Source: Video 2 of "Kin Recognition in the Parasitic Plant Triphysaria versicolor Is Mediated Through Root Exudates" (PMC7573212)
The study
Triphysaria is a parasitic plant that attaches to the roots of other plants through haustoria, which appear on its roots as rounded swellings covered by a localized proliferation of hairs. Haustoria can be triggered by chemicals or by contact with a host root. The authors study how Triphysaria roots respond to roots, and root exudates, of different species, including their own.

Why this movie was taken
It is part of the basic description of root encounters. T. versicolor seedlings were aligned to grow towards the root of another T. versicolor; a companion movie uses a root of the host Medicago truncatula instead. No transgene, added chemical or fluorescent marker is mentioned for this movie. Single panel: one root runs diagonally from upper left to lower right, and two root tips start at the upper right. The printed clock runs from 00:00 to 24:00 (hr:mm) over 289 frames, so about 5 min per frame. Scale bar 0.5 mm.

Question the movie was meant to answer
What do the growing T. versicolor root tips do, in growth, shape and surface, as they approach and meet the root of another T. versicolor?

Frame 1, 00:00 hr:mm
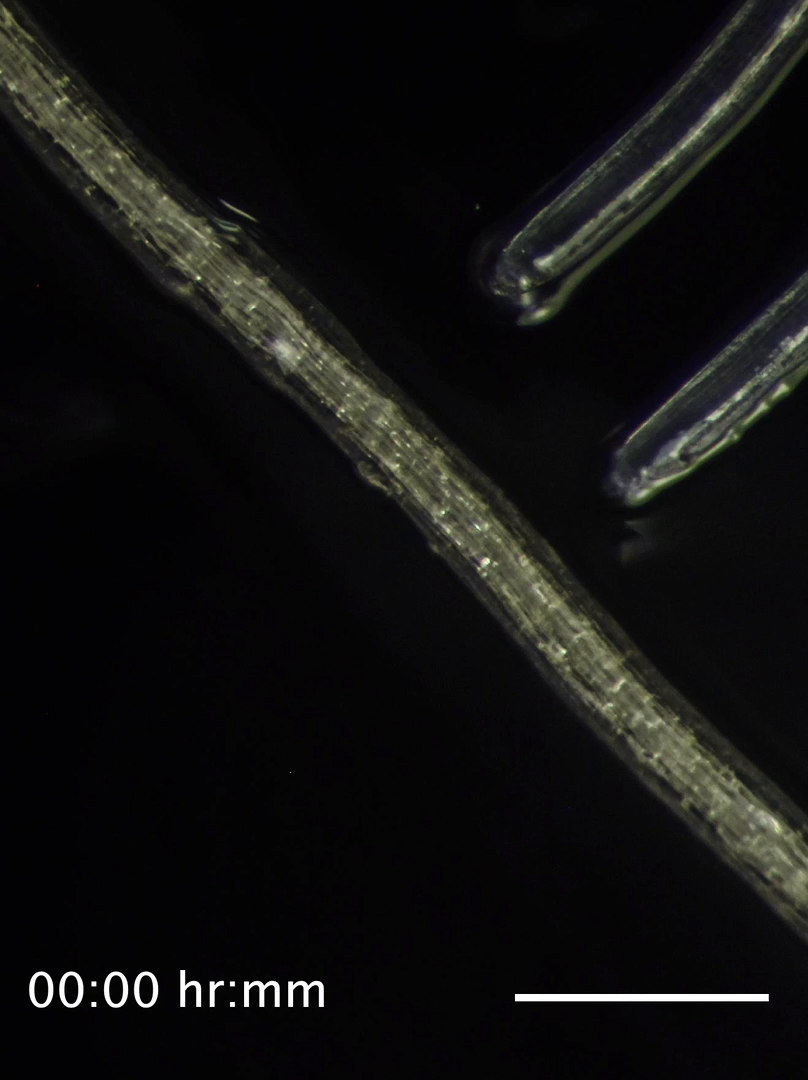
Three roots of one parasitic species are set up for an encounter: a mature *T. versicolor* root lies across the path of two growing *T. versicolor* tips. In each tip, the root cap covers a meristem that supplies new cells. Just behind it, turgor-driven elongation of those cells pushes the apex forward, and further back some epidermal cells normally grow out into hairs.

In *Triphysaria* and related parasites, quinone- and phenolic-type signals from host roots can override this program. Elongation pauses, cortical cells swell radially and epidermal cells near the apex form a dense tuft of hairs, making an early haustorium [PMC1325228]. The experiment asks whether a root of the parasite's own species provokes this or is met as an ordinary obstacle.

At the start, neither tip has made contact; gaps of roughly 0.2-0.3 mm leave room for diffusible signals to act before touch. Both tips are slender, with no swelling or hair tuft, as expected of elongating roots not yet making haustoria. The nearer root carries a row of small beads along its lower flank, and a smooth translucent band, probably liquid or mucilage, follows the flank of the other root that faces it. The target root shows long files of elongated cells and a few small surface irregularities, but no obvious haustorium. With no label, contrast comes from light scattered by walls and cell contents, so signaling itself is invisible, and one frame cannot show growth rate.

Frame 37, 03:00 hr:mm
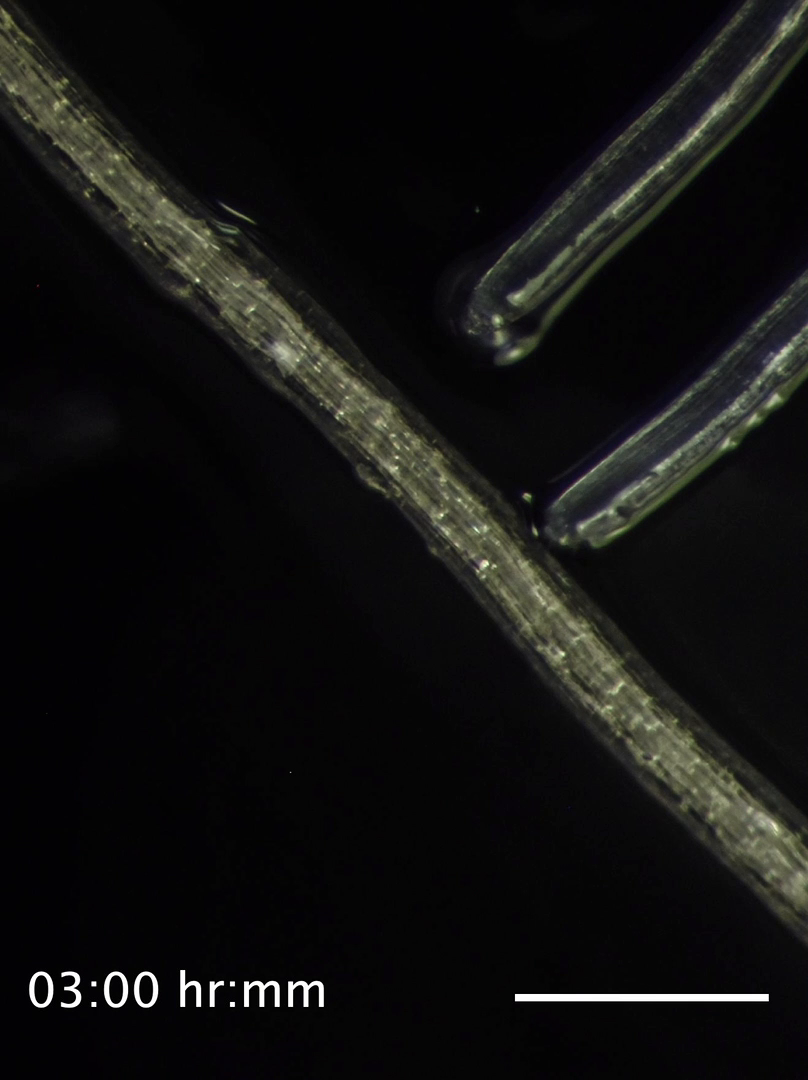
Both tips are still in ordinary elongation growth, and the nearer one has now reached the other root. Its apex advanced about 0.17 mm in 3 h, at roughly 60 µm/h for the first two hours, closing most of the gap by 02:00 and arriving at the target's margin by about 02:30-03:00. Its last steps look shorter, perhaps because the target resists it or because the apex starts to slip out of view; the overlap in this view cannot prove firm contact. The glints beside the apex from 02:00 are probably liquid or mucilage bridging the roots, not hairs.

The other tip moved nearly 0.1 mm, about half as fast, and remains roughly 0.2 mm away. Neither apex shows clear radial swelling or a hair tuft, so proximity alone has not visibly triggered a haustorium. In other work, haustorial swelling and hairs take several hours to appear after induction [PMC6726735], so a response to this new contact could still be hidden. The beads on the nearer root's lower flank stay small and do not lengthen into hairs.

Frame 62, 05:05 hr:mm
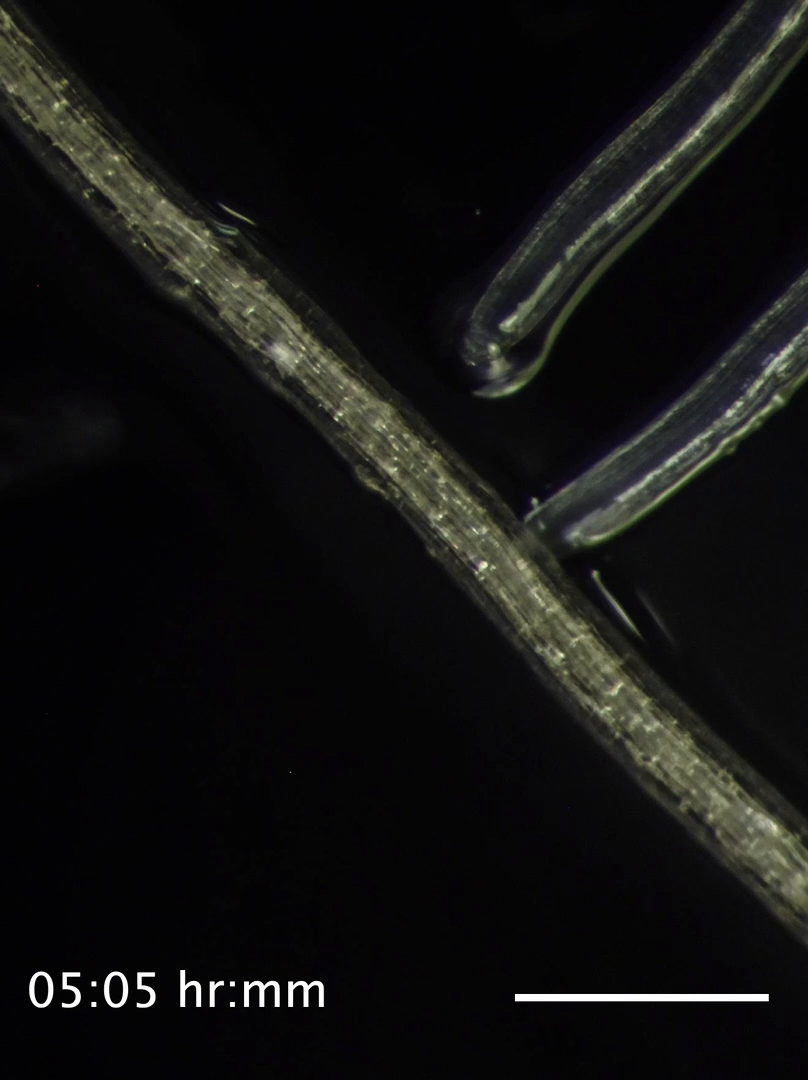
The nearer root keeps elongating although its visible end has almost stopped at the other root. Surface features on its shaft still slide toward the target at about 40-50 µm/h, close to the approach speed, while the visible end gains only 30-40 µm in 2 h and its outline fades into the target's margin. An arrested root would hold these cells still, so the apex is probably growing under the target or out of the image plane. The fine curved lines that appeared beside the contact by about 03:20 and persisted are probably the edges of a liquid bridge, which fits touch without proving it.

The second root advanced roughly 50-55 µm, about 25 µm/h, and cut its gap to the target to about 0.14 mm. Its apex also turned by roughly 8 degrees toward its neighbour's side, so cells on the opposite flank probably elongated more. The film along its flank exaggerates the concave outline. Gravity, moisture or chemical guidance cannot be separated here.

Neither root shows clear radial swelling or a hair tuft. After 2 h of apparent contact, a haustorial response remains neither seen nor excluded.

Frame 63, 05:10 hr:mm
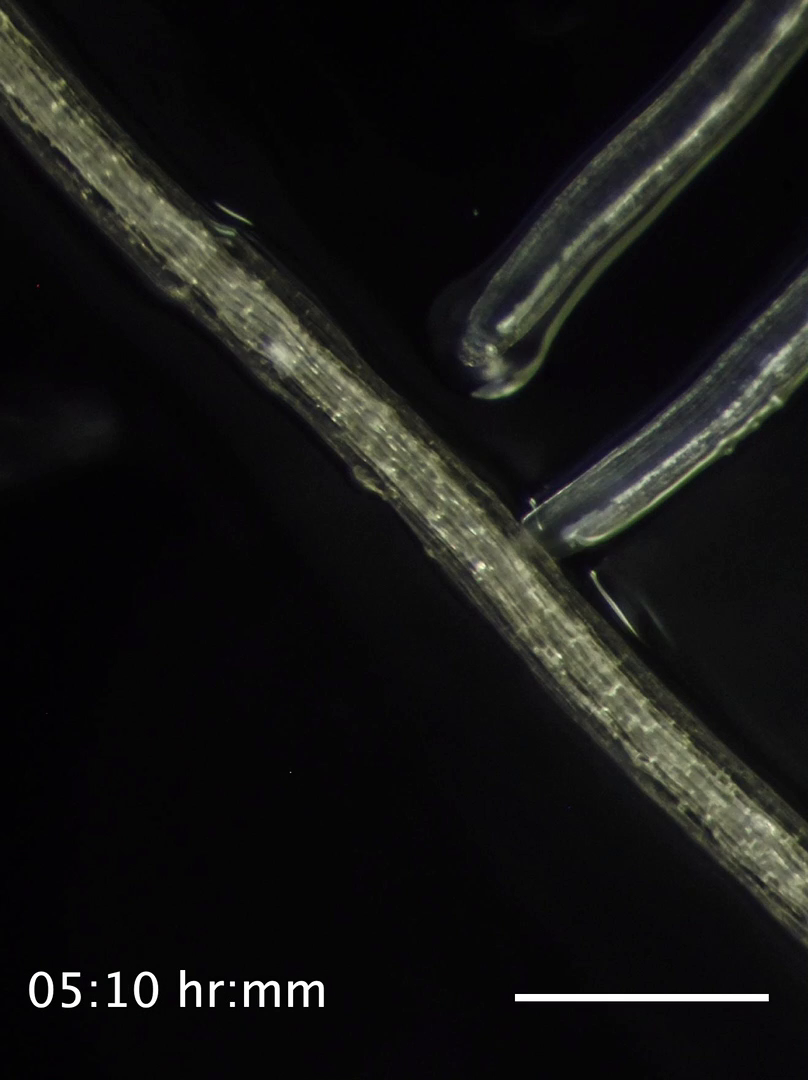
Neither root visibly changed its growth or form in these 5 minutes. At its recent 25 µm/h, the free tip would add only about 2 µm, too little to separate from the focus shift between frames, so its apparent stillness is not evidence of arrest. The apex keeps its bend and remains about 0.14 mm from the other root.

The nearer root keeps its width at the target's margin, so its cortical cells are not visibly expanding radially while its apex is obscured. One tiny bright projection, present in both frames, sits where its upper flank meets the target. It lies where the first glints appeared, so it is probably liquid or mucilage held in the corner between the roots rather than a young hair. The target's cell files look crisper in places, which the focus shift explains without any response in that root. Any signalling after contact therefore has no visible outcome yet.

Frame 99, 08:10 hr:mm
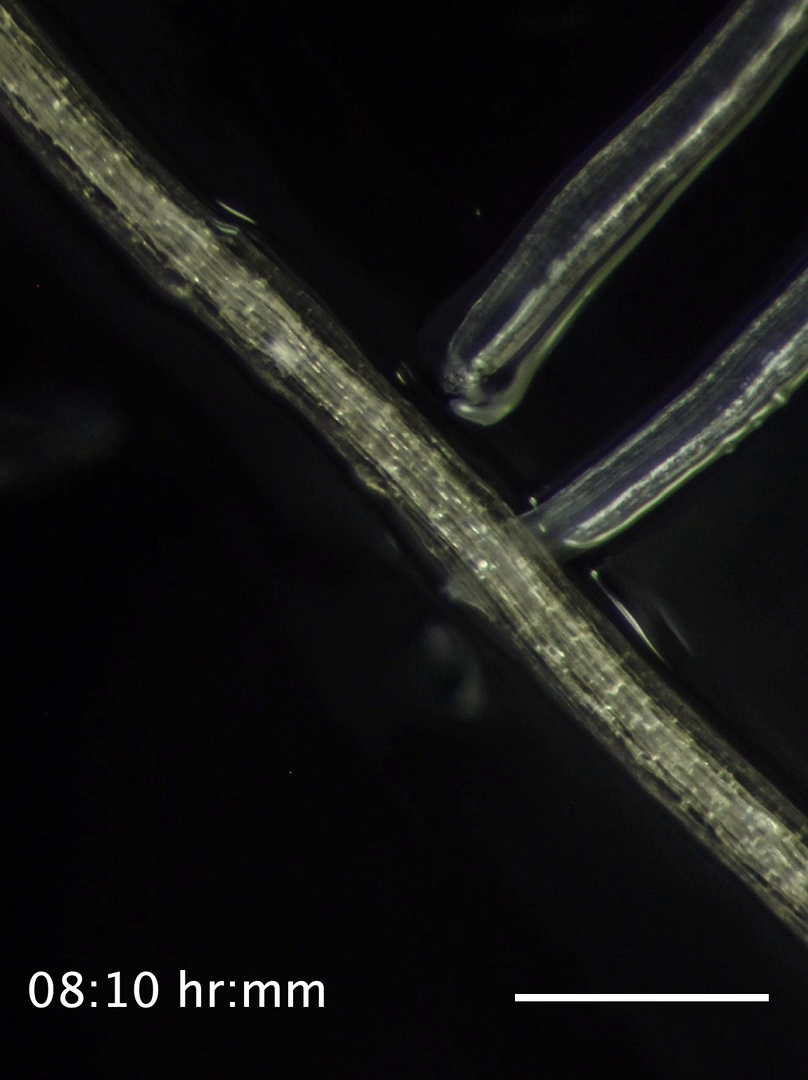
The nearer root has probably grown beneath the other root and is now emerging on its far side. From about 06:30 a pale bulge builds at the far margin, exactly in line with this root, with a faint, spreading glow beyond it. If that bulge is the apex, crossing about 0.2 mm since about 03:00 implies roughly 55 µm/h, close to its approach speed. On the near side, shaft tissue keeps sliding under the target at about 20-35 µm/h, which directly supports hidden elongation. It slides past the tiny bright projection, which stays in the corner between the roots, so that projection is liquid or mucilage and not a hair on the shaft. A local response of the target is less likely, but the glow alone could be displaced liquid. Since appearing, the bulge has extended only about 30 µm, slower than the crossing.

The free root keeps a steady pace of about 25 µm/h, leaving a gap near 0.06 mm; glints in it by 08:10 suggest liquid is bridging. The lobe beside its apex broadens, but it is smooth and lacks cellular texture, so it is probably the film on its flank. The root body itself keeps its taper, and no hair tuft is visible on either root.

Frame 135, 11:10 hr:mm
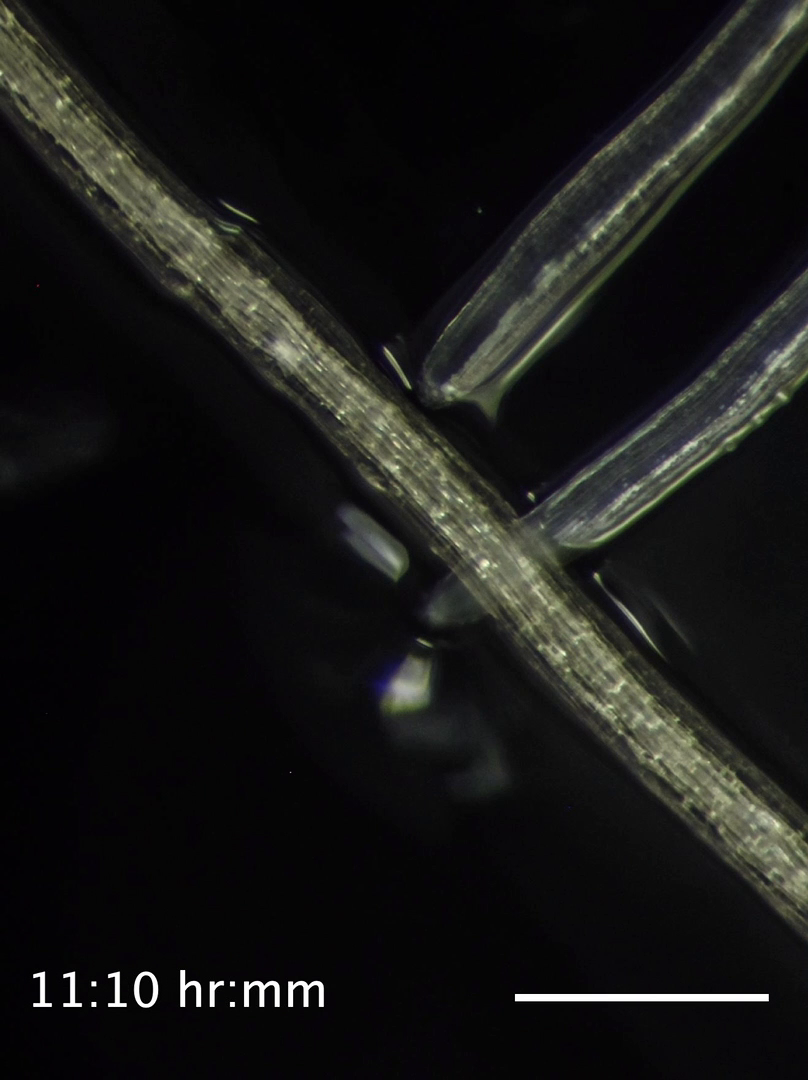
The nearer root has almost certainly passed under the other root. A tapered, translucent apex now projects from the far margin, in line with its shaft, and extends steadily, gaining roughly 60 µm in 3 h. That is about 20 µm/h, about a third of its approach speed, so elongation may be partly restrained, although growth out of the image plane would also shorten the visible path. Its smooth outline argues against a local swelling of the target. The bright facets that appear and enlarge around it are probably light bent by liquid or gel displaced by the tip.

The free root eases from about 25 to 15-20 µm/h and has nearly reached the target's margin; contact remains uncertain. Its apex stays tapered, and the lobe beside it has drawn out into a pointed film, as liquid or mucilage would and root tissue would not. Neither visible tip carries a hair tuft, so crossing a conspecific root has not produced a recognizable haustorium so far.

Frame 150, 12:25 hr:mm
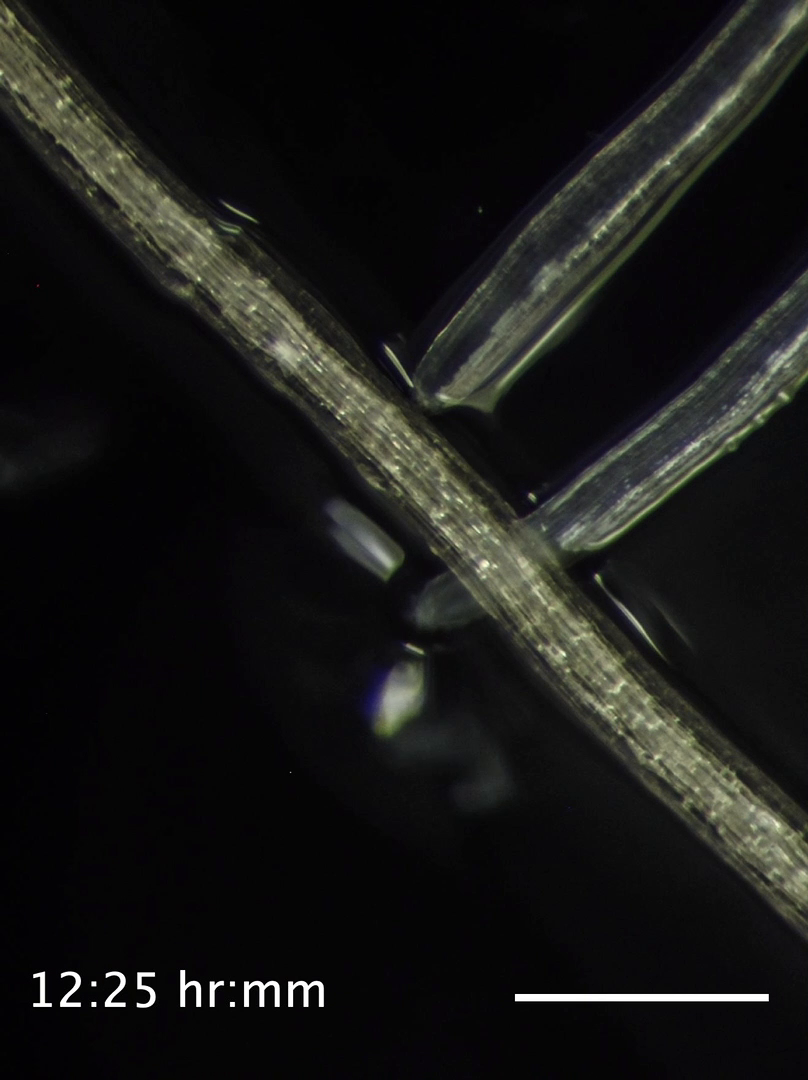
The root that passed beneath its conspecific keeps elongating. Its apex gains roughly 25 µm in 75 min, about 20 µm/h, so the slower pace since it emerged persists without arrest. The exposed part now shows faint lengthwise lines, probably cell files, which further supports a root tip rather than a swelling of the target. The bright facets beside it shift outward as it advances, consistent with liquid or gel being pushed by the tip.

The free root advances only about 10-20 µm, and its apex is now practically at the target's margin, though touch remains unproven. The film beside it has become less pointed and broader. About 0.6 mm behind this apex, one faint projection now grows out of the upper flank and reaches some 20-30 µm. It is probably a single epidermal cell making an ordinary root hair in the maturing zone, too isolated and too far back to be a haustorial tuft.

Neither visible apex has widened or grown a tuft, some 9 h after the first root reached the target. In other work, *Triphysaria* forms haustoria within about twelve hours of exposure to *Arabidopsis* roots [PMC1325228], so this favours continued ordinary growth, but the segment hidden under the target cannot be judged.

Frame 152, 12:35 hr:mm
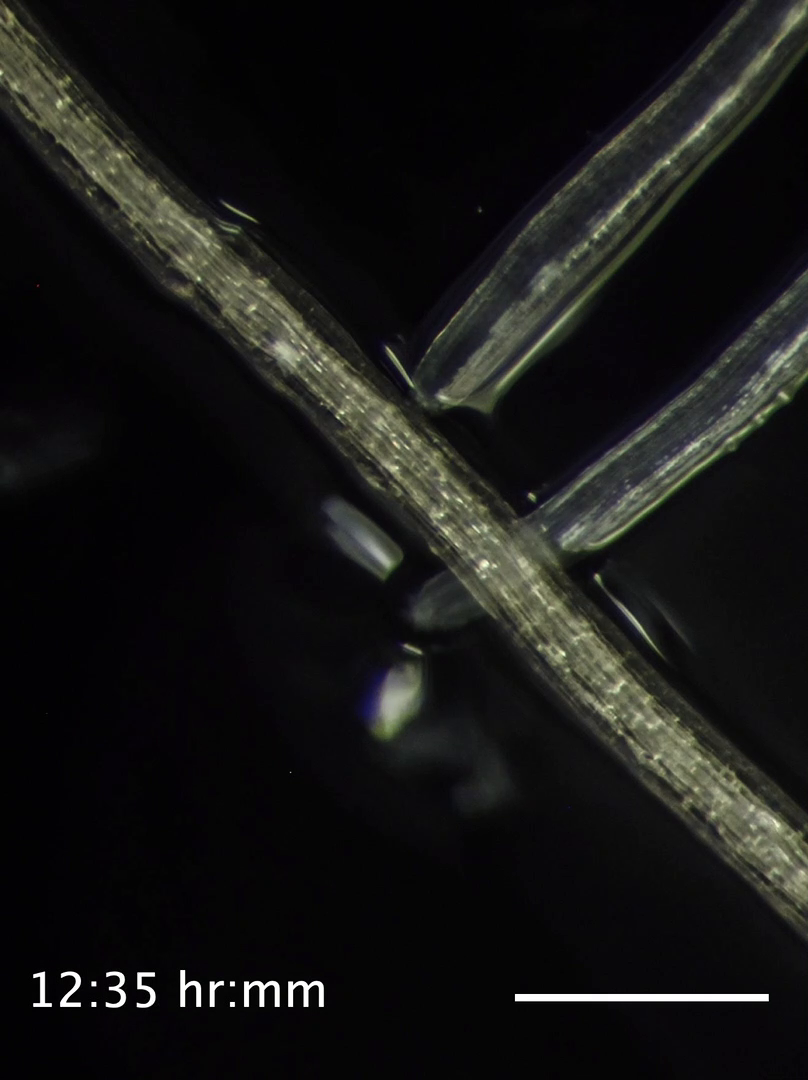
The root that passed beneath its conspecific is probably still elongating, with no visible change in its growth program. Its apex lies only a few micrometres farther from the target's margin, and the nearest liquid or gel facets have shifted outward by a similarly tiny amount while the target's own cells stay put. That fits the roughly 3 µm expected in 10 minutes at its recent 20 µm/h, but is too close to the measurement limit to show a change in speed. The exposed apex keeps its narrow, tapered outline, so its cells still appear to be expanding mainly lengthwise rather than radially.

The free root shows no measurable advance at the target's margin. At its recent pace it would add only 2-3 µm, so this does not mean that contact has stopped it. Neither visible apex has gained hairs or a swelling, but an interval this short adds almost nothing to the case against a haustorial response.

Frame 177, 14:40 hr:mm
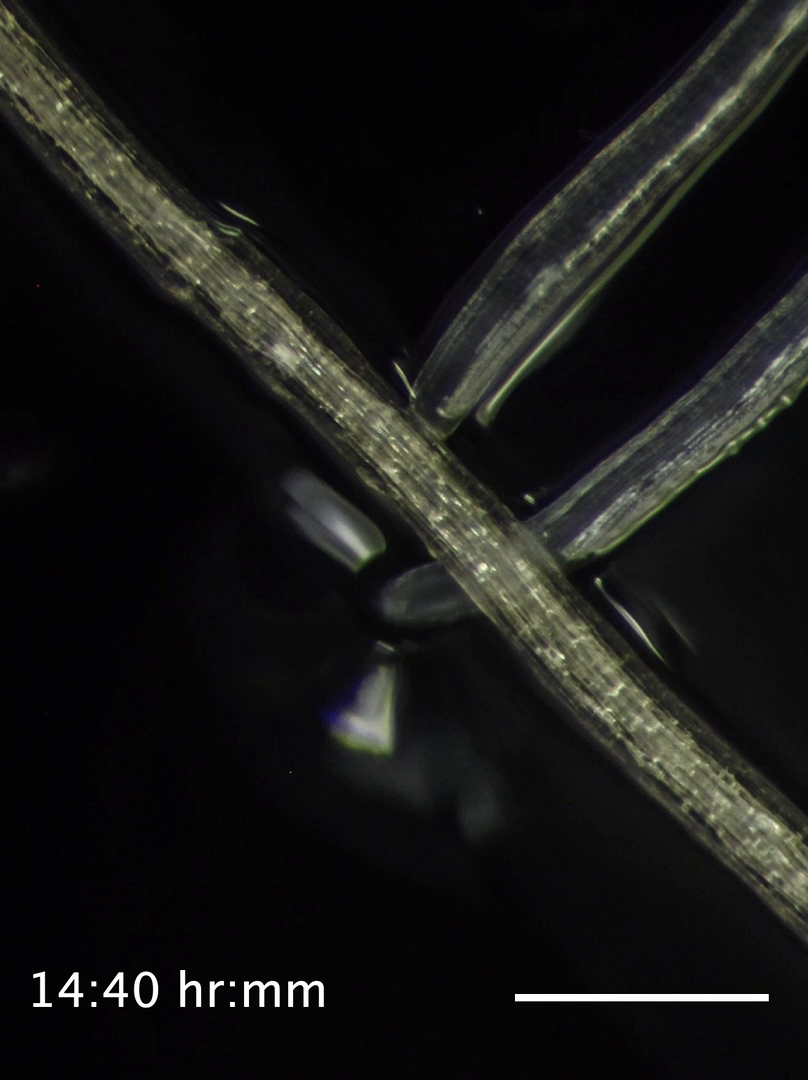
Both tips are still elongating, and neither is stopped by the conspecific root. The apex that passed beneath it extends another 60-70 µm in just over 2 h, about 30 µm/h. That is modestly faster than the 20 µm/h I estimated before, so the slowing after it emerged was not a progressive shutdown. Restraint by the crossing may be easing, or the tip may be turning further into the image plane. The exposed shaft lengthens while staying slender and tapered, and the refractive facets shift outward ahead of it.

The free root now gains about 50 µm, and its rounded apex overlaps the target's margin, where touch is likely but still unproven. The film beside it separates from the apex and retracts along the flank as the tip moves past, which supports liquid or mucilage rather than tissue.

Neither visible apex swells or grows a hair tuft, consistent with continued axial growth rather than haustorium formation. The hidden segment remains unassessed, and the free root's apparent contact is too recent to judge.

